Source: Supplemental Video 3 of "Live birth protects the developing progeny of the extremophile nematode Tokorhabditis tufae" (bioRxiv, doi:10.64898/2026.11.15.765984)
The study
T. tufae comes from Mono Lake, a salty, arsenic-rich lake. Unlike most nematodes, it gestates its progeny and gives birth to larvae. The authors study its stress resistance, egg-laying neurons and muscles, and the behaviour of mothers and larvae.

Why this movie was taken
It is a representative high-speed recording of a larva at birth from a day-2 adult (second day of adulthood), apparently wild type. It is one panel of greyscale transmitted light, with no fluorescent marker. Methods for such recordings: worms in NGM buffer on 2% agarose pads, 10x objective, moving-stage tracking microscope, 20 or 120 frames per second; the rate for this file is not stated. The printed clock runs from 0 to 0.39508 s; many file frames are repeats. Scale bar 100 µm. The first frame carries a white dashed line and dot, unexplained in the caption; in a related figure larvae are traced and circles mark the larval head, so they probably mean the same here.

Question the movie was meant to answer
What posture and movement, if any, does the larva show around birth?

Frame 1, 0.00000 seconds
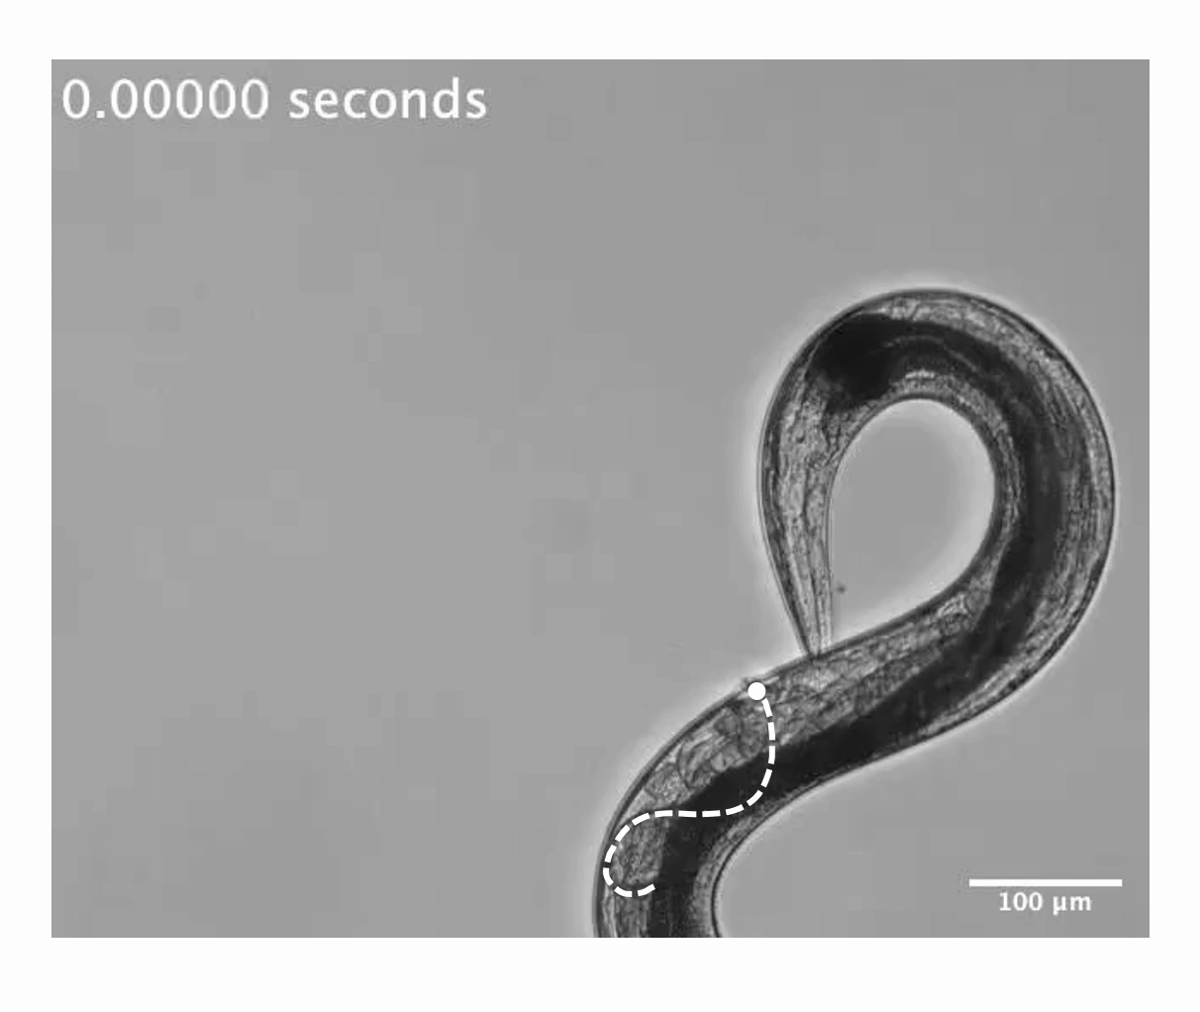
The system is a mother nematode and the young she carries in her uterus. In nematodes generally, the uterus opens through the ventral vulva. In *C. elegans*, vulval and uterine muscles, driven by egg-laying motor neurons, open this passage and eggs are expelled to hatch outside. *T. tufae* instead retains its progeny, which this study reports are born as third-stage larvae, so the offspring has working muscles and a nervous system and could contribute to its own exit. The recording asks how the larva is postured at birth and whether it moves, passively or actively.

At time zero the larva appears still to be inside, with its head at the vulva. The mother's dark, granule-rich intestine is pushed to one side by a paler uterus packed with curved outlines, probably larvae or late embryos. The tracing, if it marks the larva and its head as in the related figure, shows a body of roughly 230 µm folded into an S, head first at a small irregularity in the mother's body wall that is probably the vulva. No larval body is clearly outside yet. The mother is bent into a tight loop that brings one tapered end, probably her head with its pale pharynx in front of the dark intestine, against her midbody near this site. One still frame cannot show whether either animal is contracting.

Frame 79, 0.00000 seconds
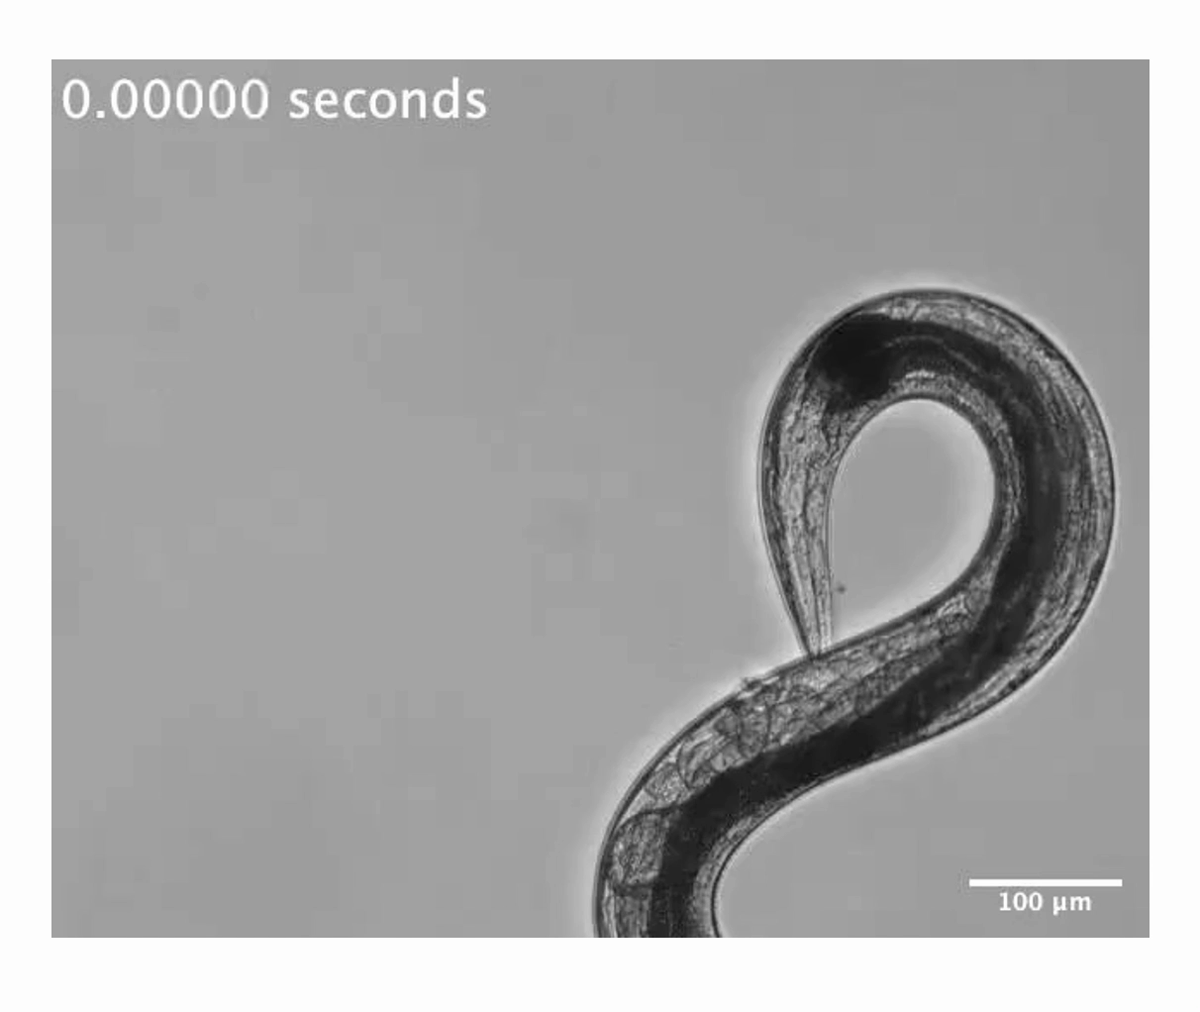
Neither mother nor larva has moved: the clock still reads zero and every contour of the mother matches, so this is the same instant with the tracing removed. Whether either animal is contracting remains open.

The bare view does show the birth site better. A small, ragged projection breaks the otherwise smooth cuticle where the dot had been. It is probably the vulval lips, perhaps with the tip of the larval head just reaching the opening. Just inside, the uterus holds overlapping curved outlines, as expected if flexible young are folded against one another. Farther along, a rounded profile about 40 µm across matches the bend at the far end of the tracing. The middle of the traced larva runs along or over the dense intestine, where I cannot follow a separate body, so the S-shaped posture relies partly on the authors' tracing, perhaps guided by later frames.

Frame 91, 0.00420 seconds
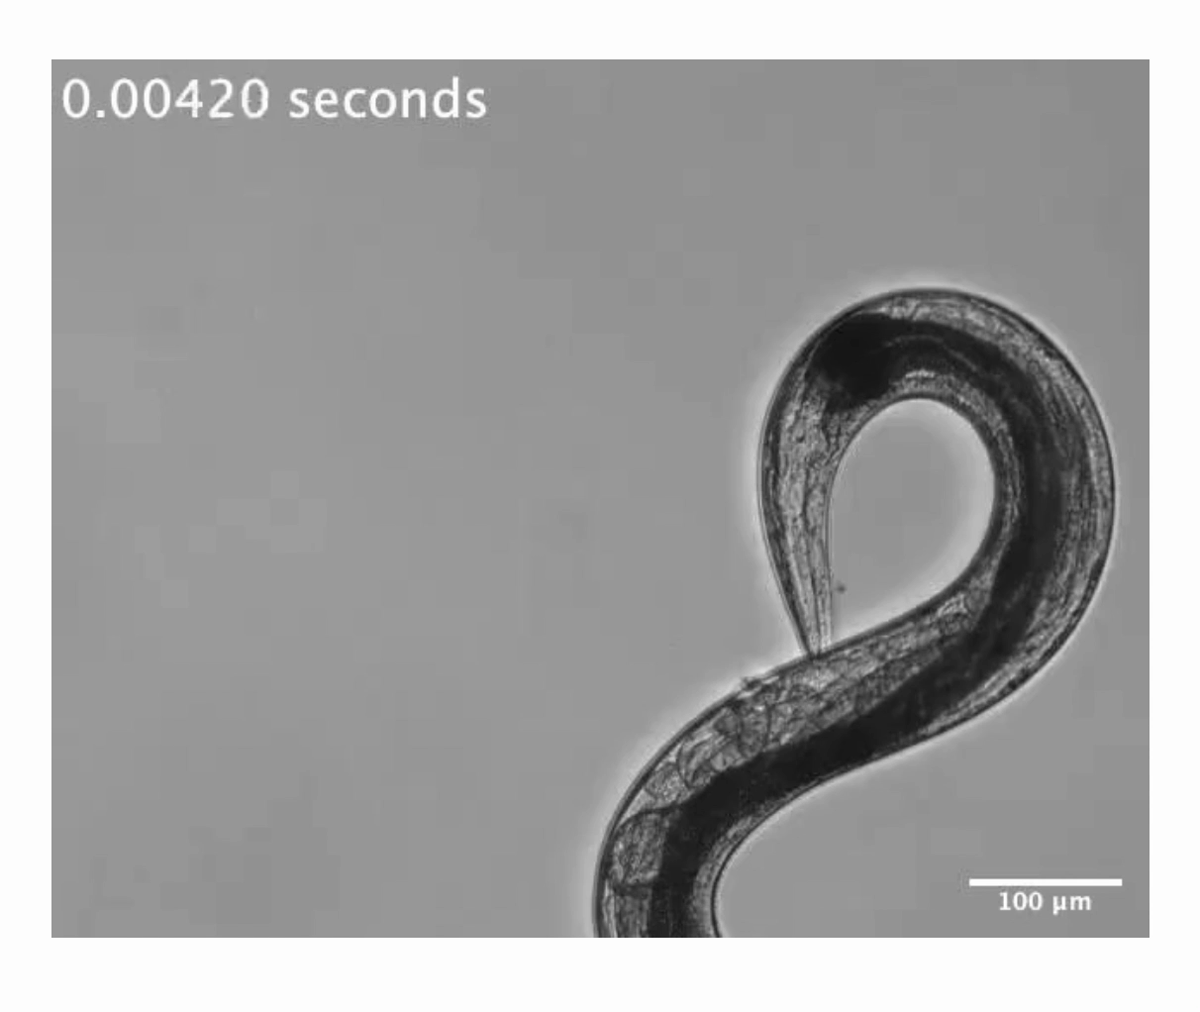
Neither mother nor larva has visibly moved after 4.2 ms. The mother holds the same tight loop, the small projection at the probable vulva is unchanged, and the curved outlines in the uterus keep their positions, with no larval body outside. The only difference is a slight overall dimming, which is not a change in the animals.

This stillness says little about whether the muscles are active. Body-wall and egg-laying muscles in *C. elegans* take tens of milliseconds or more to shorten appreciably, so even a contraction already under way might not shift tissue visibly in this time. The step is also shorter than the 8.3 ms between exposures at 120 frames per second, so if that rate was used, this may be the same exposure repeated. The larva therefore still appears to be at the opening, and neither a maternal push nor larval movement can be inferred yet.

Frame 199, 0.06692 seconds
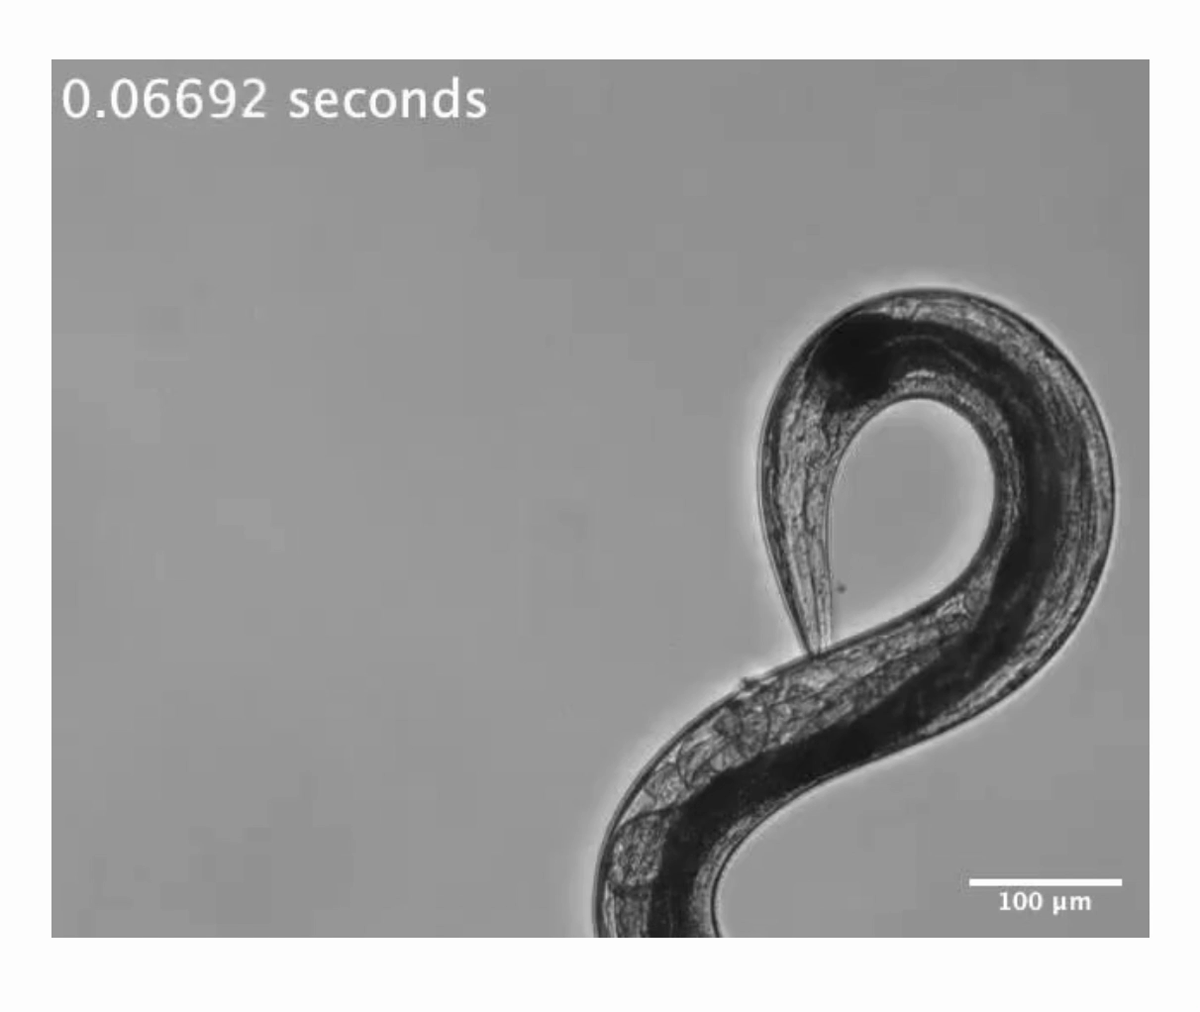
Mother and larva both still hold their posture 67 ms into the recording. The maternal loop, the small projection at the probable vulva and the curved outlines in the uterus keep their places, and no larval body has come out. The slight differences in texture inside the uterus are no larger than compression flicker, so I do not read them as larval movement.

This is more informative than the 4 ms step, provided the interval contains new exposures: about eight at 120 frames per second, but only one or two at 20. In *C. elegans*, a crawling body usually shifts visibly over such a time, so the mother is probably pausing or moving very slowly. There is no sign yet of a maternal squeeze that shortens or narrows the midbody, or of the larva bending. Muscle could still be building tension against a closed vulva without visible shortening, so what will start the exit remains open.

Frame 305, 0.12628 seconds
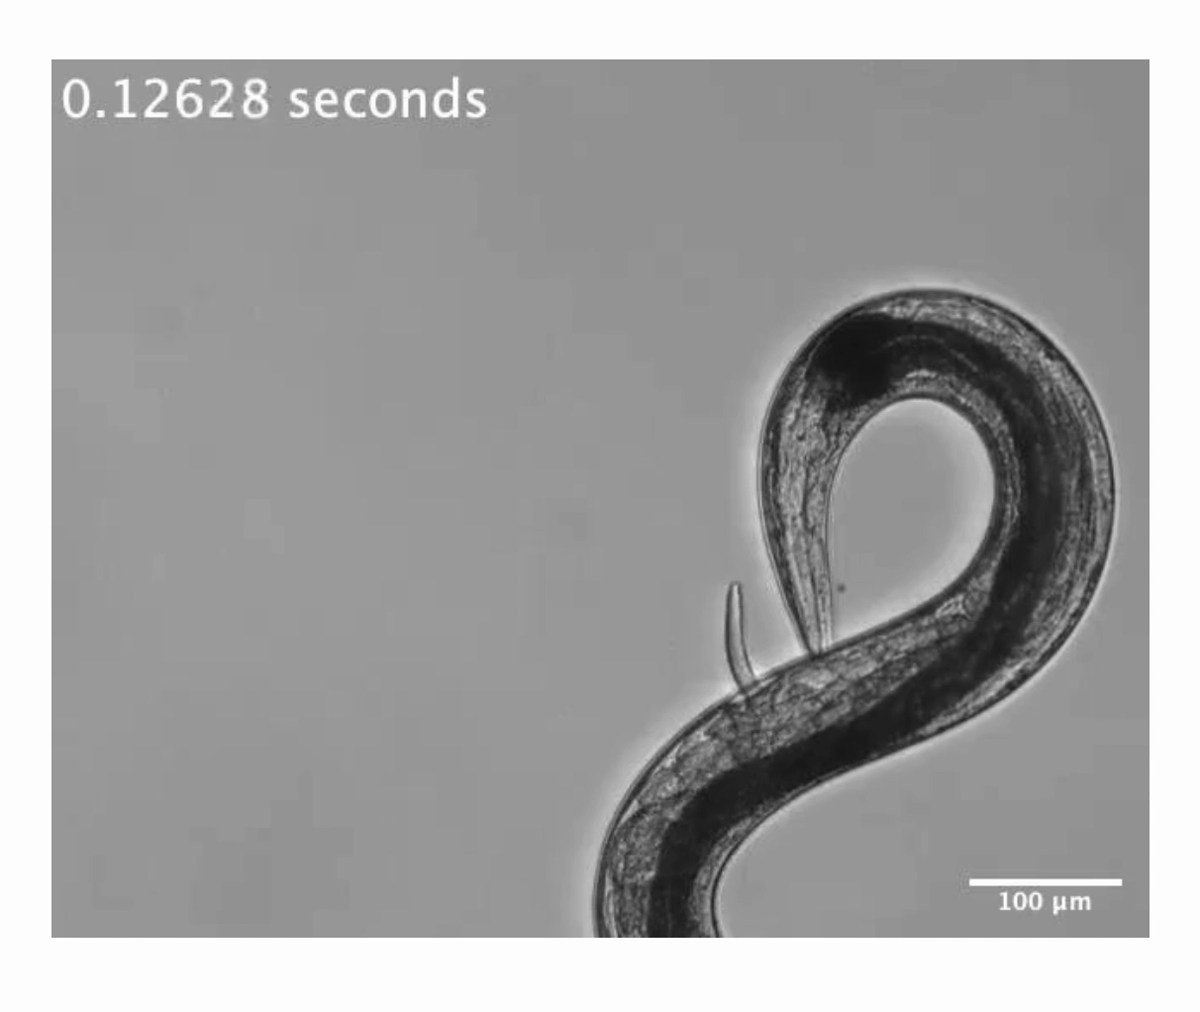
The larva is leaving the uterus head first through the vulva. Its tip first shows clearly at about 85 ms, and by 126 ms roughly 70 µm is outside, averaging about 1.5 mm/s, while the mother's loop and girth stay still. What drives it is not shown. Maternal pressure is one candidate: *C. elegans* holds about 140 kPa inside, which is thought to help release eggs when vulval muscle contracts (PMC12633729). The larva is another, since a body folded in the uterus could straighten against its walls by elastic recoil or its own muscle. No bending wave runs along the exposed part, but most of the body is still hidden. In the study's other recordings, vulval twitching does not precede birth, and a larva leaves even a mother killed with SDS, though far more slowly. Active maternal muscle is therefore not essential.

The blunt leading tip supports head-first exit. The larva emerges nearly straight, then takes on a gentle single curve, which could be elastic release from folding, drag, or early muscle activity. Uterine outlines just inside the vulva rearrange as it leaves, and from about 110 ms the rounded profile farther along begins to narrow, probably the larva's far bend being drawn out. New positions about every 8 ms show that the earlier stillness was a real pause.

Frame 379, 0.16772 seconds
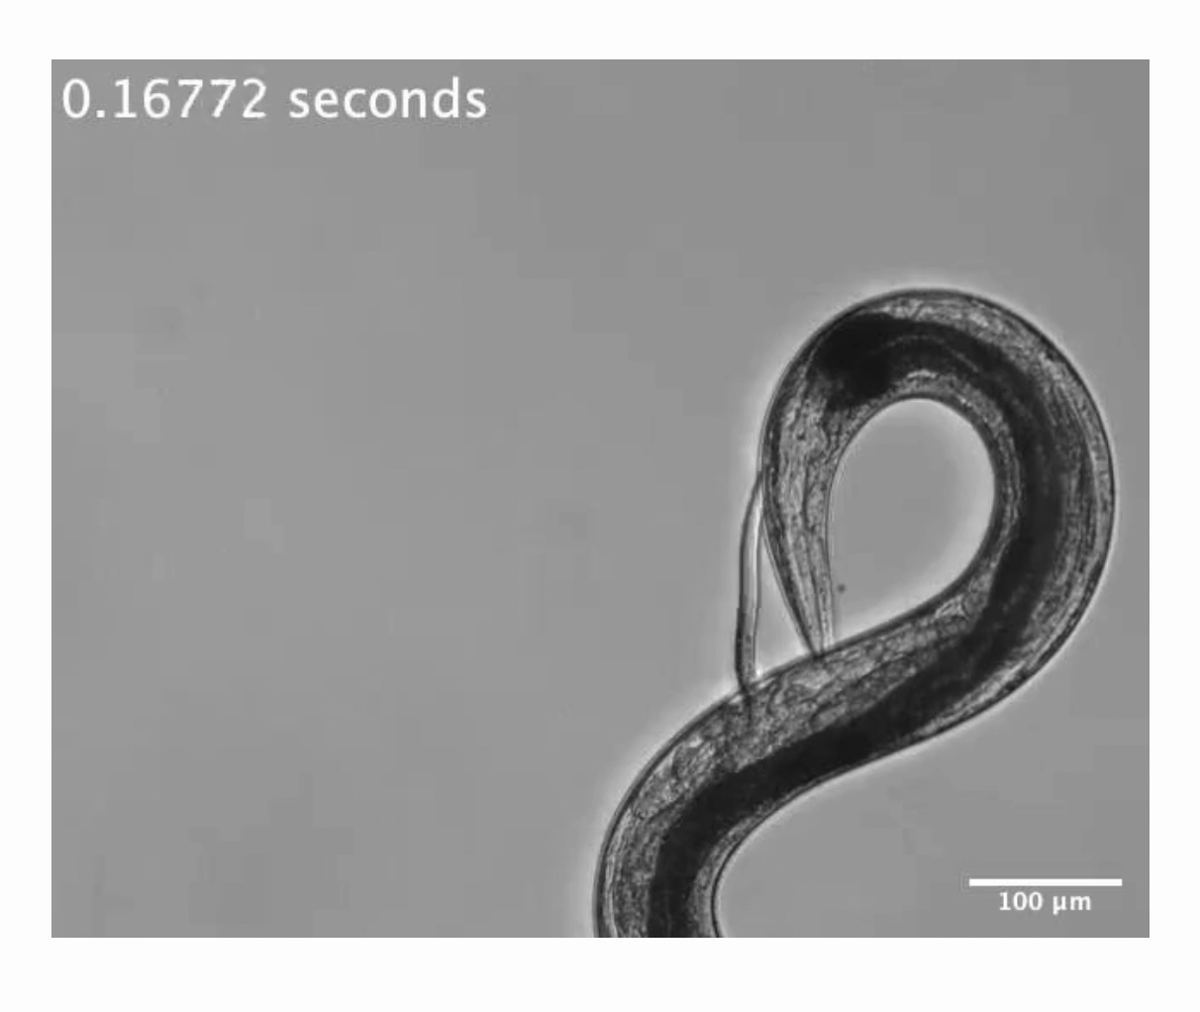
The larva keeps sliding out, now faster: exposed length roughly doubles from about 70 to 145 µm in 41 ms, averaging nearly 2 mm/s. If the traced length of roughly 230 µm is right, over half is now out. Exit is still one-way, and the mother's loop and girth hold steady, so no whole-body squeeze is visible. Internal pressure acting through an open vulva, or the hidden part of the larva straightening inside, would both fit. Falling resistance as the larva unfolds might explain the speed-up.

The larva stays in a shallow curve without a travelling bend. Its leading end already leans toward the mother's loop before reaching her edge, so contact did not start the curve; residual folding or larval muscle tone could have. Darker, granular tissue now follows the pale front, probably intestine behind the pharynx, supporting head-first birth. Deeper in the uterus the rounded profile collapses and is gone by about 155 ms. This links it to the departing larva and supports the traced fold, whose far bend is probably being pulled straight.

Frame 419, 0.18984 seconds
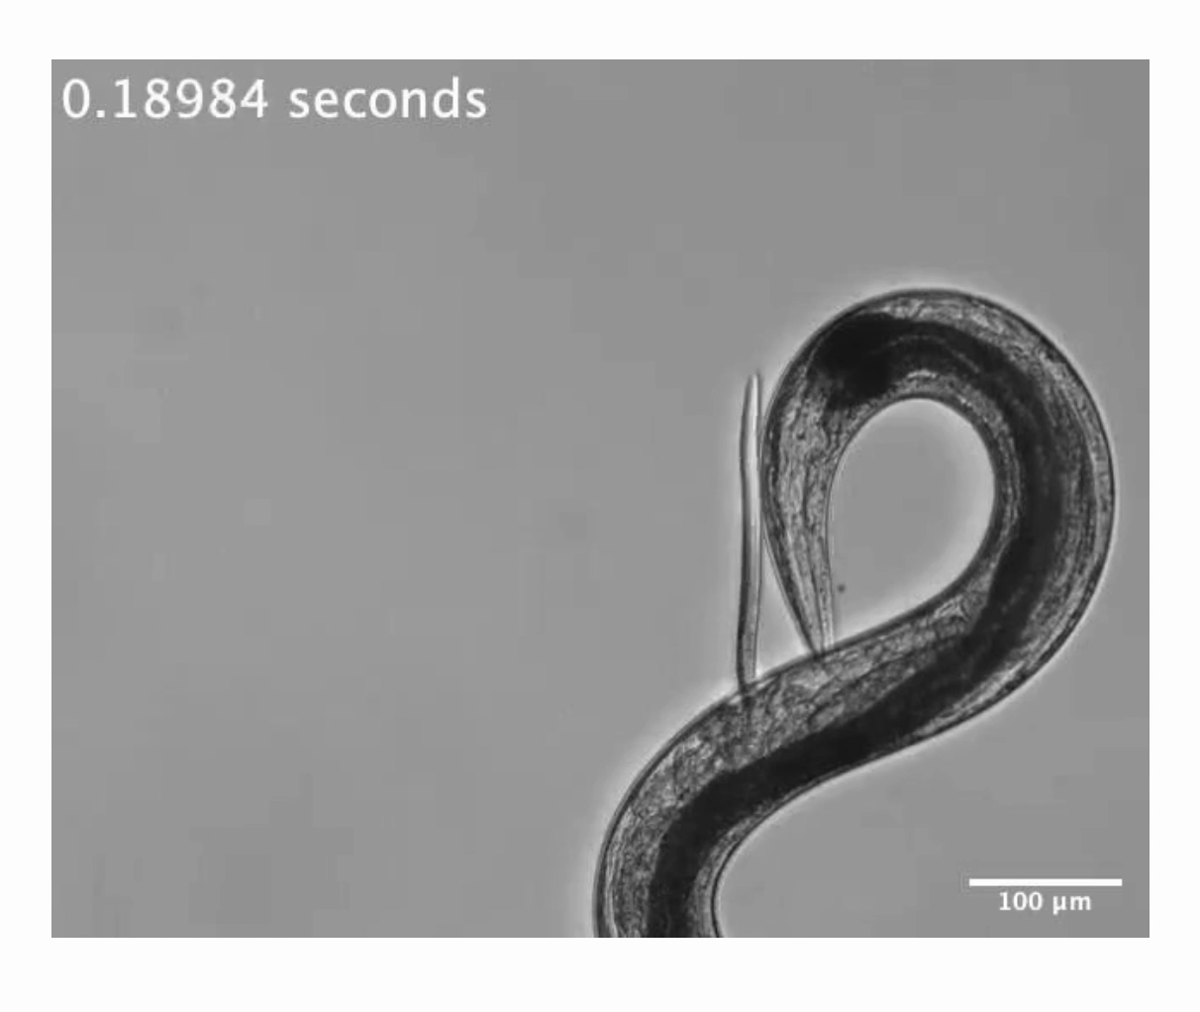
The larva is now mostly outside and still accelerating: about 210 µm is exposed, close to the full traced length of roughly 230 µm. The base at the vulva is still about as wide as the midbody, so the tapering tail probably remains inside and the larva may be longer than the tracing suggests. It gains about 20 µm and then about 40 µm in the last two 8 ms steps, so exit reaches nearly 5 mm/s. A little of the tip may have been hidden over the mother's edge, but the steady growth of the steps makes the speed-up real.

The larva's front stays against her until about 183 ms, then swings clear within one exposure and lies nearly straight beside her. This loss of the shallow curve could be elastic recoil as contact is released, or a contraction of larval body-wall muscle; a single straightening with no travelling bend cannot distinguish them. The mother still shows no body-wall movement. The acceleration could mean less friction as thinner parts of the larva pass, under internal pressure or the larva's own straightening.

